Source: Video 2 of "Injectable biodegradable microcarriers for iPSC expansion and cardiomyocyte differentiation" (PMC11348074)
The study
The authors make porous, biodegradable PLGA microcarriers by thermally induced phase separation (TIPS), pre-condition them with the attachment protein vitronectin (VTN-N), and test them as a substrate for growing and injecting human induced pluripotent stem cells (iPSC) and cardiomyocytes derived from them (iPSC-CM).

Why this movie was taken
It is one of three recordings of iPSC-CM on TIPS microcarriers at different culture times (7, 10 and 14 days); this one is at 10 days. The cells come from a human episomal iPSC line. The view is a single greyscale transmitted-light field, with no fluorescent marker. Microcarriers were sieved to less than 250 µm diameter. The methods describe brightfield recordings of iPSC-CM activity at 60 frames per second for 30 s, but it is not stated that this file used those settings. No clock or scale bar is visible. It is also not stated whether this sample had been passed through a syringe or needle, or whether day 10 counts from seeding or from injection.

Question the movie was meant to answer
What activity, if any, do the cells and the microcarriers carrying them show after 10 days in culture, and how does it vary over time and across the field?

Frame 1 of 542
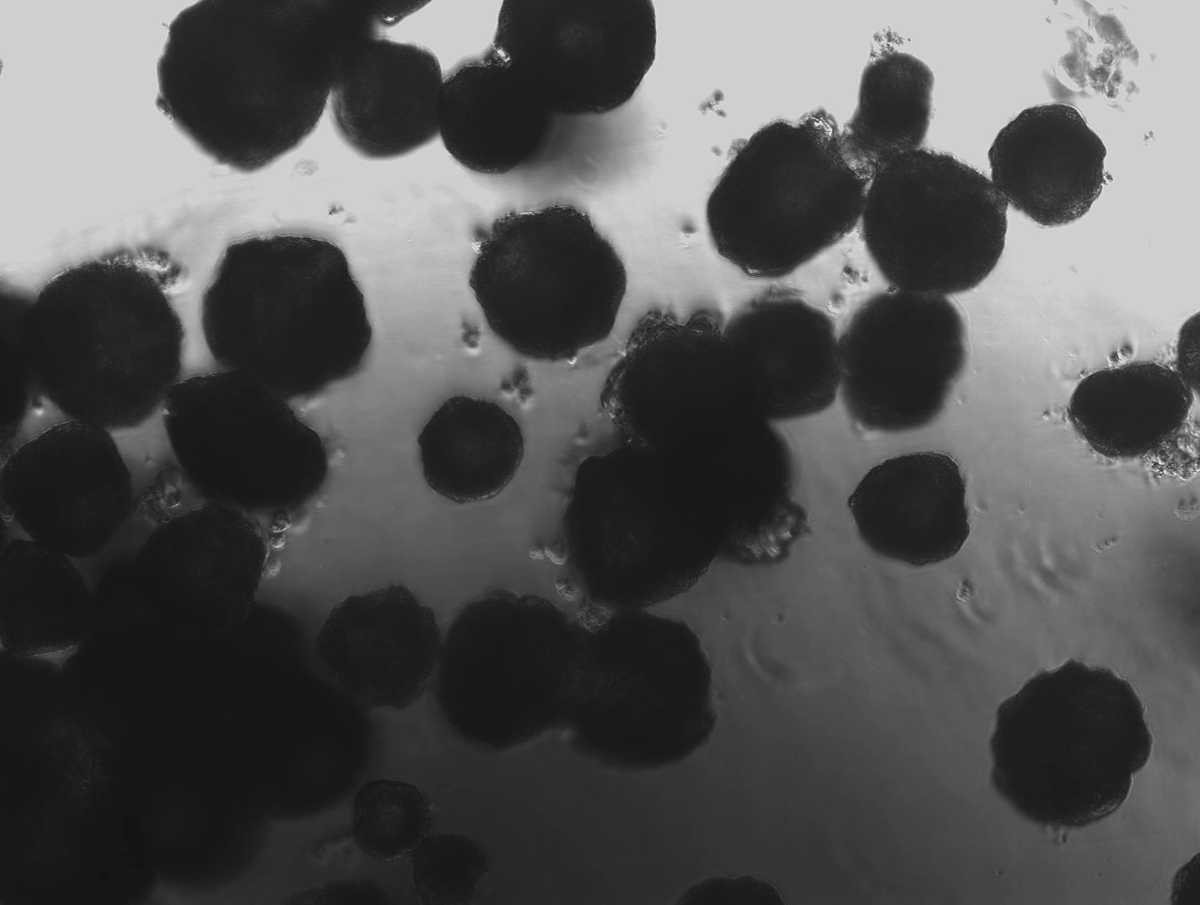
The system here is a set of human iPSC-derived cardiomyocytes living on porous PLGA microcarriers, which hold them through integrins that grip the adsorbed vitronectin and matrix the cells have probably added since. In such immature cardiomyocytes, spontaneous membrane depolarisation opens calcium channels, released calcium switches on the sarcomeres, and the cell shortens until calcium is pumped away. Gap junctions can pass the impulse on, so connected cells beat as one. A carrier is a passive load: it should move only if enough attached cells shorten together, and neighbouring carriers should share a rhythm only if living tissue joins them electrically or one simply tugs another.

At day 10 the carriers are still discrete bodies, some isolated and others clustered. Their pores scatter transmitted light so strongly that cells inside or across their faces are hidden. Probable cell material shows only at the margins, as granular, lobed caps and as a translucent bridge linking carriers in the upper-right group; whether these are cardiomyocytes, other cells or dying clumps cannot be told without markers. Small loose clusters lie between carriers, probably shed cells or debris.

One frame cannot reveal contraction. The test is whether margins or whole carriers move and return repeatedly, which drift would not do, and whether linked carriers do so together.

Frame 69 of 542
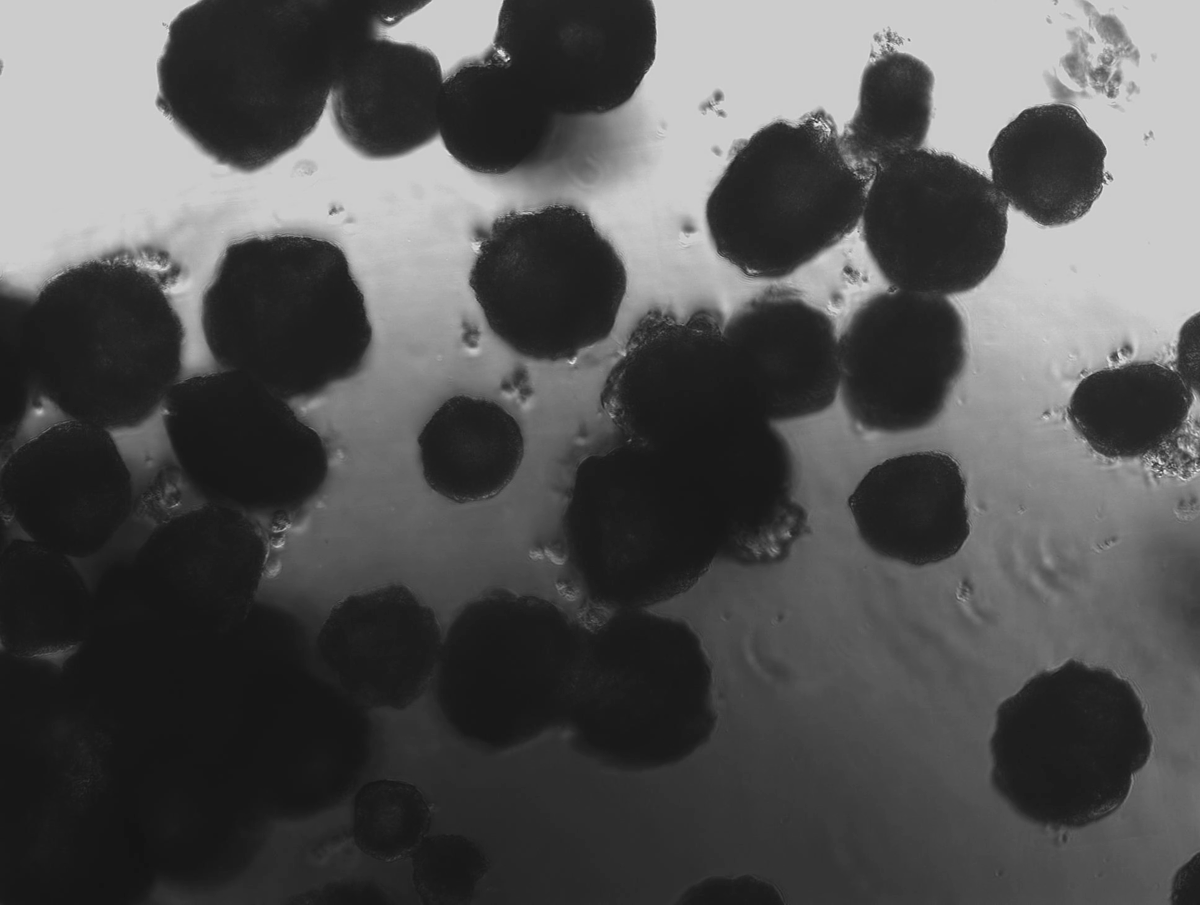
The cardiomyocytes contract once early in this interval and then relax. From about frame 9 the central carrier of the upper-right group, the one below it, the outer neighbour and the small carrier across the bridge move together by about 2% of a carrier's diameter, peak near frame 13, are half-way back by about frame 17 and creep home by about frame 30. The lone carrier beneath hardly moves, so this is neither drift nor a stage jolt.

Other parts take part. The granular cap on the inner side of the central cluster moves into the cluster as the upper-right group moves toward it, and the row of carriers below slides the same way, toward the cap's side. Such convergence suggests that the shortening tissue lies in the central cluster and drags the attached carriers.

The bridge tissue shifts a few frames before the beat, and an out-of-focus carrier at the outer edge of the left-hand cluster twitches near frames 4 and 60, with different timing. More than one patch may therefore be active, but one main beat gives no rhythm yet.

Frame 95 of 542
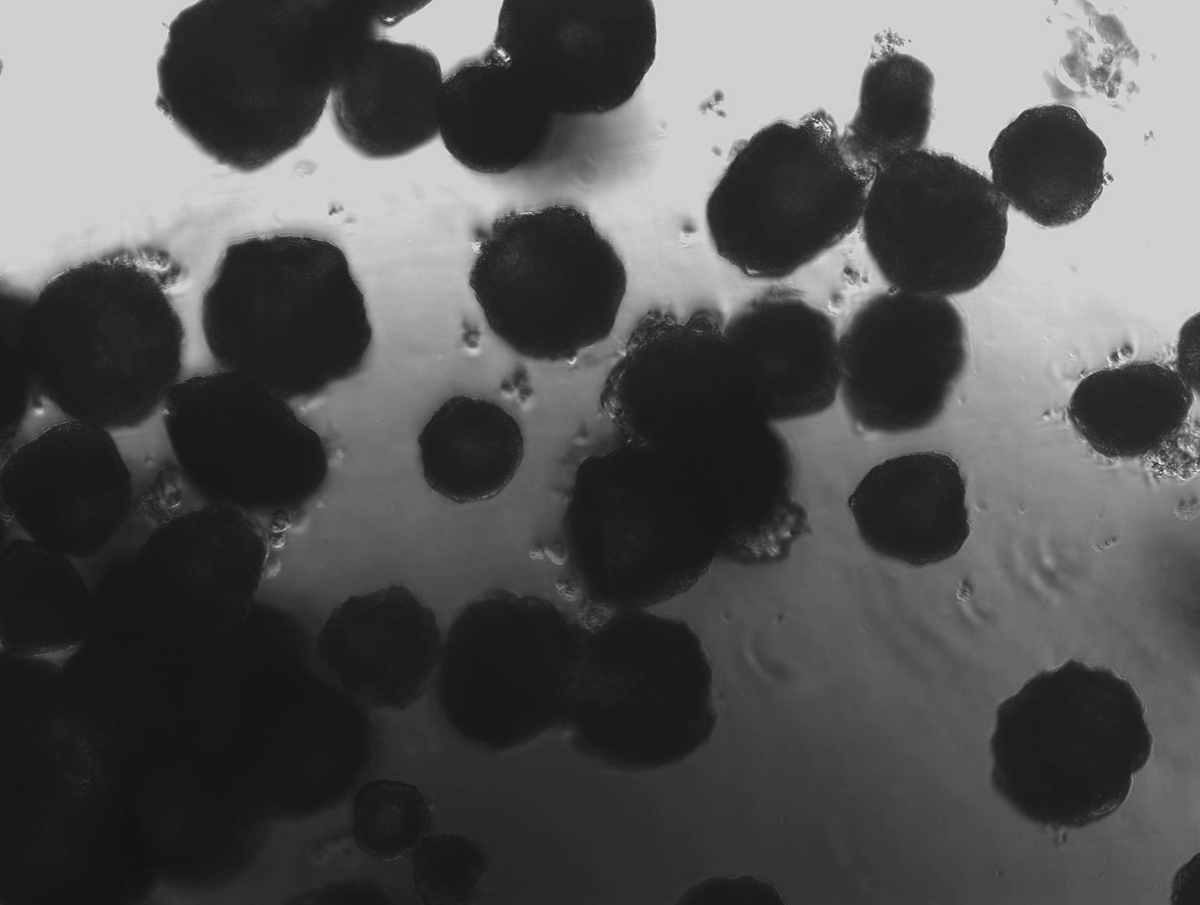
The cardiomyocytes contract a second time, and the whole upward stroke and most of the recoil fall inside this interval. From about frame 82 the upper-right group moves toward the central cluster's cap side by about 2% of a carrier's diameter, peaks near frame 85 and is half-way back by frame 89, with a small remainder left at frame 95. The granular cap and the lower row of carriers move in the same beat, as they did in the first. The repeat along one path, with the lone carrier almost still, makes spontaneous beating the best explanation.

A smaller, separate movement comes first. Near frame 73 the left-hand carrier of the group and the translucent bridge shift toward each other, while the central cluster and lower row do not move. Cells in the bridge probably shortened on their own, so two pacemakers may share this group.

The main onsets lie about 73 frames apart, or 1.2 s at an unconfirmed 60 frames per second. One interval does not establish a rhythm.

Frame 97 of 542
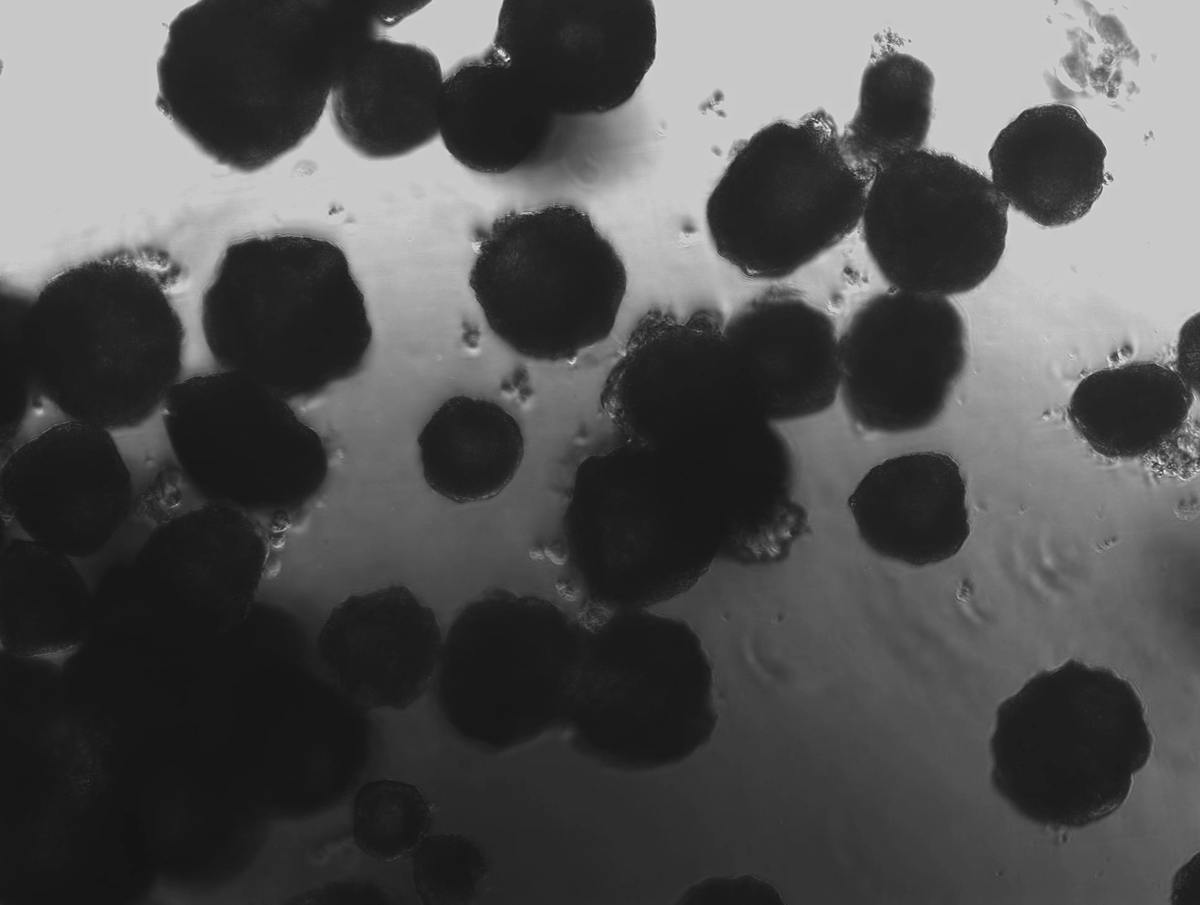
The cardiomyocytes are in late relaxation. The upper-right group creeps back by about 0.1% of a carrier's diameter over these two frame steps, the tail of its second recoil, and no new beat begins there or in the lower row. The granular cap of the left-hand cluster stays seated. The slight dimming of the field is a change in illumination, not cell shortening.

The fast part of the recoil is already over. The slow remainder fits residual cross-bridge detachment and the viscous return of tissue and attachments, with cytosolic calcium probably close to its resting level. At an unconfirmed 60 frames per second this is only about 33 ms, too short to tell more.

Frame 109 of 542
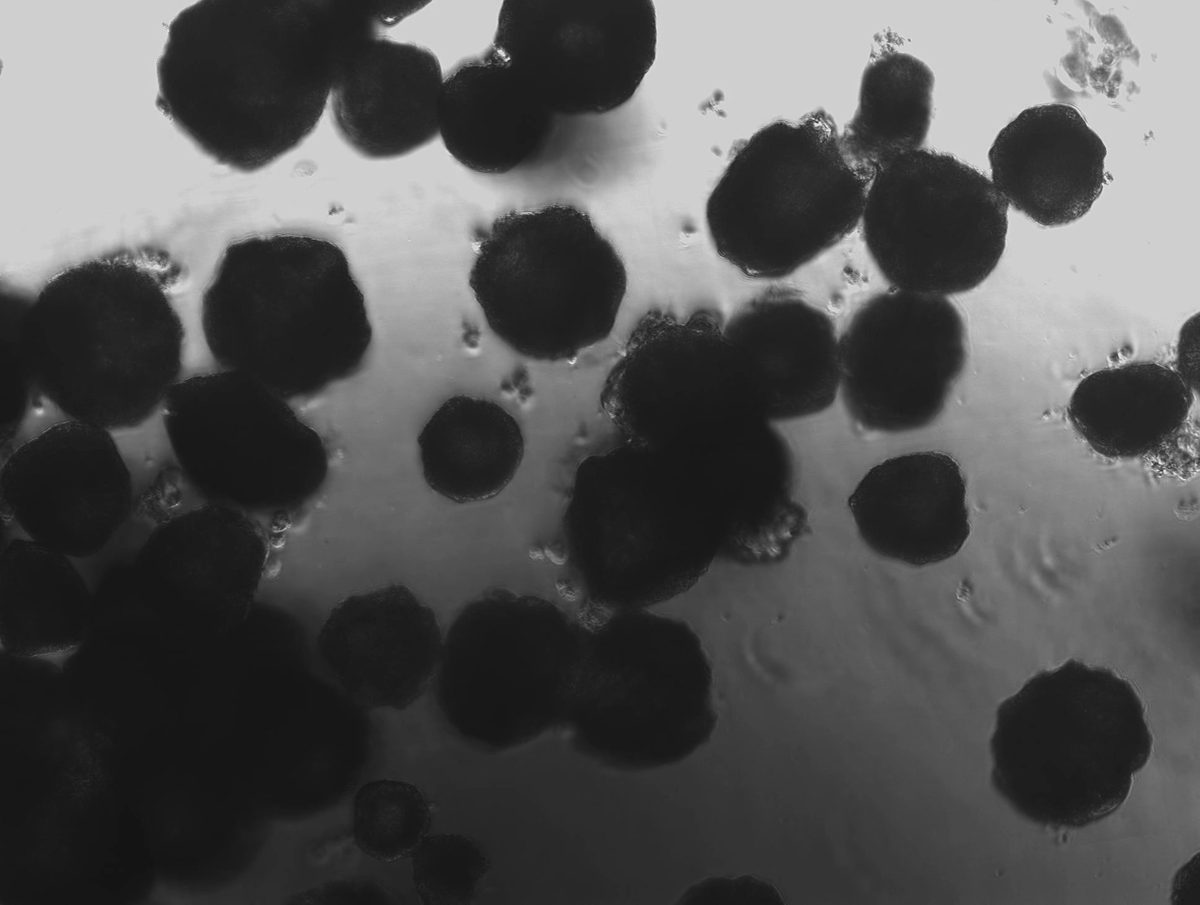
The cardiomyocytes finish relaxing and enter diastole. The last small offset of the upper-right group and of the lower row disappears, and by frame 109 both are within about 0.2% of a carrier's diameter of rest. The left-hand cluster's granular cap stays seated. The slight rebrightening affects the whole field, so it reflects illumination.

The cluster of carriers along the upper margin shows a slow shift of less than 1% of a diameter, greatest near frame 102 and mostly reversed by frame 109. It is slower than the main beat and does not coincide with one. Tissue between those carriers may be contracting slowly, or they may simply be swaying on loose attachments; one event cannot decide.

The main group has now been settling since frame 85. With the two onsets about 73 frames apart, stillness here is what a pause between beats should look like.

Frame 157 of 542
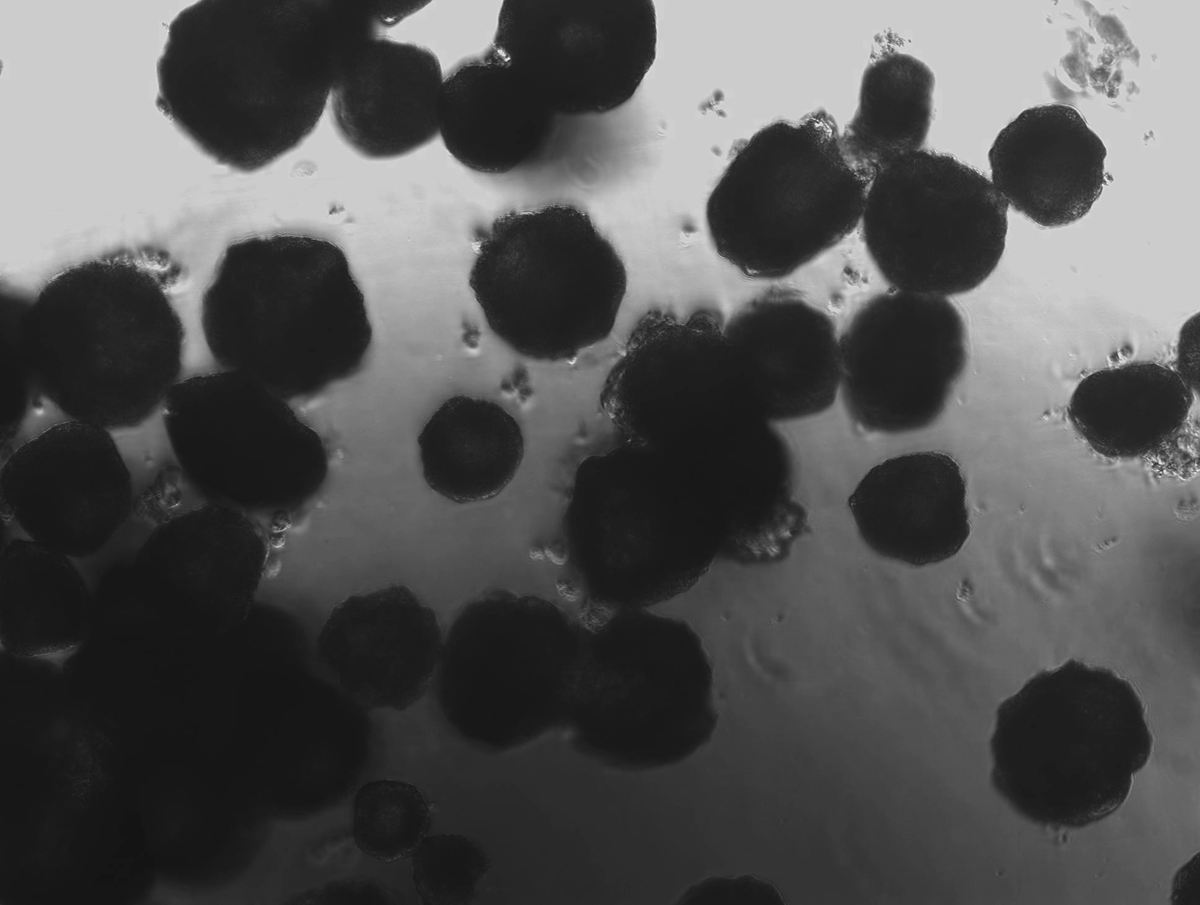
The cardiomyocytes beat a third time, late in the interval. The upper-right group rests until frame 147, then moves with the granular cap of the central cluster and the lower row from about frame 148. The group peaks near frame 151 at just under 2% of a carrier's diameter, is half-way back by frame 155, and still holds about a quarter of its displacement at frame 157. Stroke takes roughly four frames and recoil longer, as expected when calcium release engages the sarcomeres quickly and calcium removal and elastic return follow.

This onset comes about 66 frames after the last, compared with 73 before it, so the main pacemaker is recurrent but not exact.

The out-of-focus carrier at the outer edge of the left-hand cluster also twitches, near frame 120, while the main group is at rest. With earlier twitches near frames 4 and 60, it seems to carry tissue with a pacemaker of its own. The left-hand granular cap itself stays seated.

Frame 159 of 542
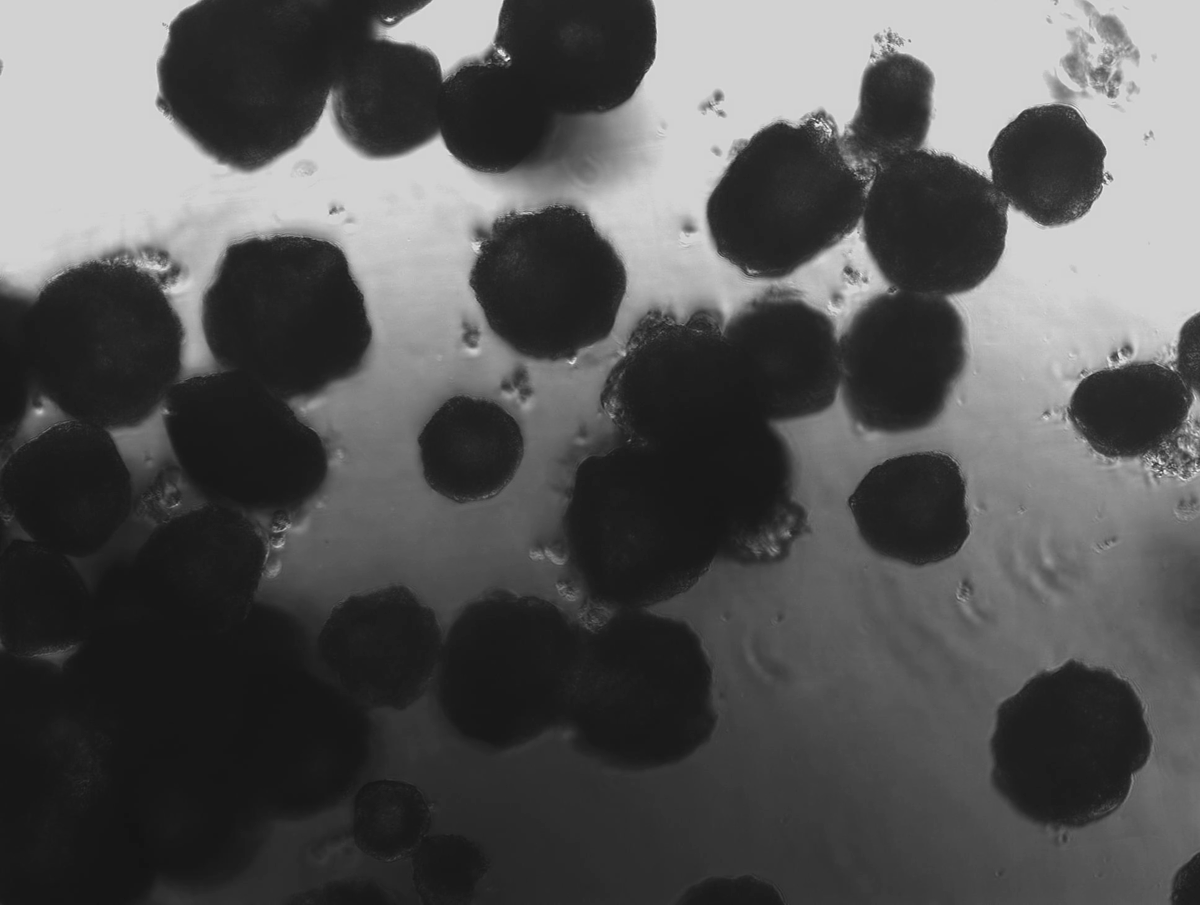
The cardiomyocytes are relaxing from the third beat. Over these two frame steps the central carrier, the one below it, the outer neighbour and the small carrier across the bridge each move back by about 0.2% of a carrier's diameter, and the lower row also slides slightly back. The left-hand cluster's granular cap stays seated. The slight brightening spans carriers and empty medium alike, so it comes from illumination.

The recoil is clearly slower here than in its first frames. Most cross-bridges have probably already let go, leaving stretched matrix and attachments to draw the carriers home against the medium. At an unconfirmed 60 frames per second this is only about 33 ms, so it samples a small part of the relaxation.

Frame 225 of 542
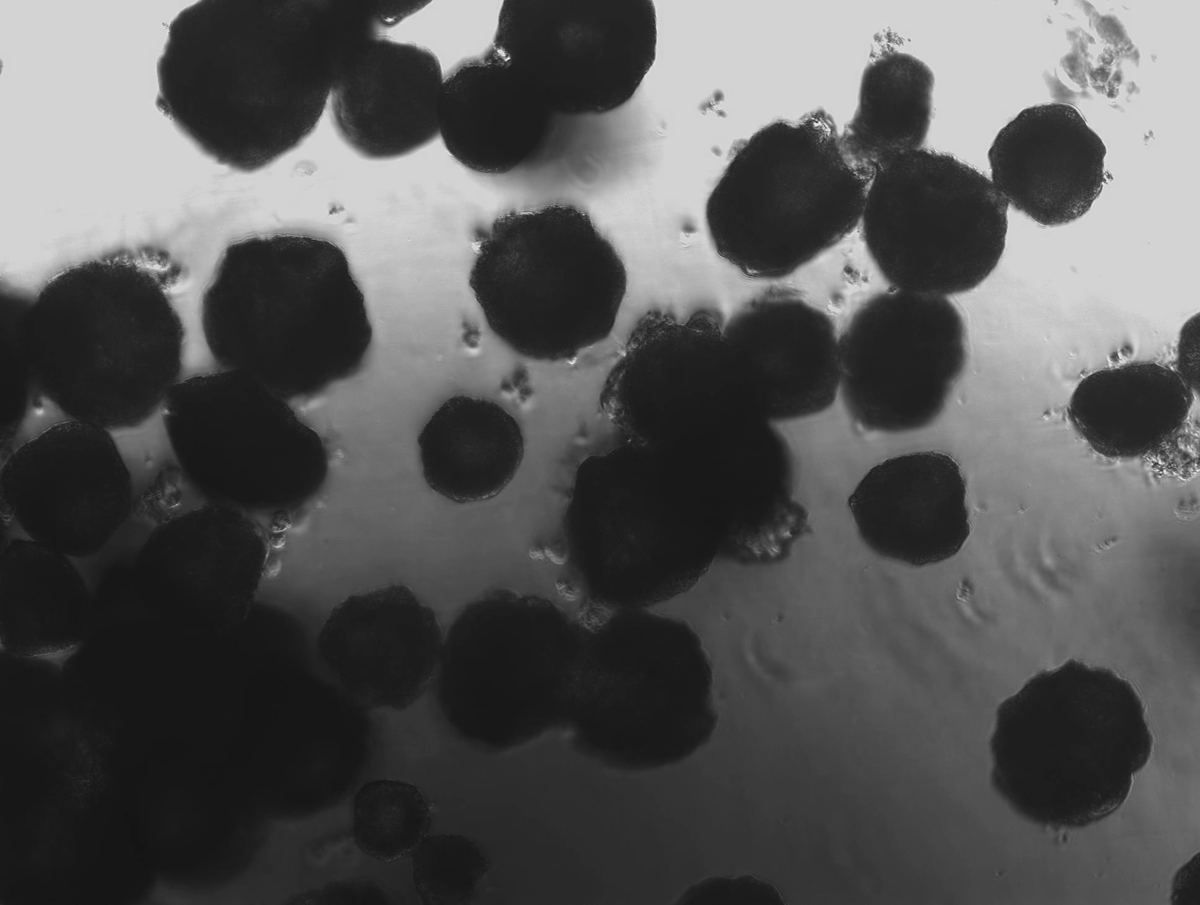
The cardiomyocytes complete their third recoil, rest, and start to fire again in the very last frame. The upper-right group settles over the first ten or so frames and then stays put. At frame 225 the granular cap on the inner side of the central cluster and the lower row have just begun to move, and the upper-right group barely has. That is about 78 frames after the previous onset, the longest cycle so far.

The long rest fits diastole, with calcium low and pacemaking cells drifting toward threshold. Activity does not stop elsewhere. The out-of-focus carrier at the outer edge of the left-hand cluster twitches near frame 177, about 57 frames after its last, and a carrier at the lower margin moves every 23-27 frames. The carriers along the upper margin make another slow shift of less than 1% of a diameter, greatest near frame 194.

These separate timings indicate several patches with independent pacemakers rather than one connected tissue.

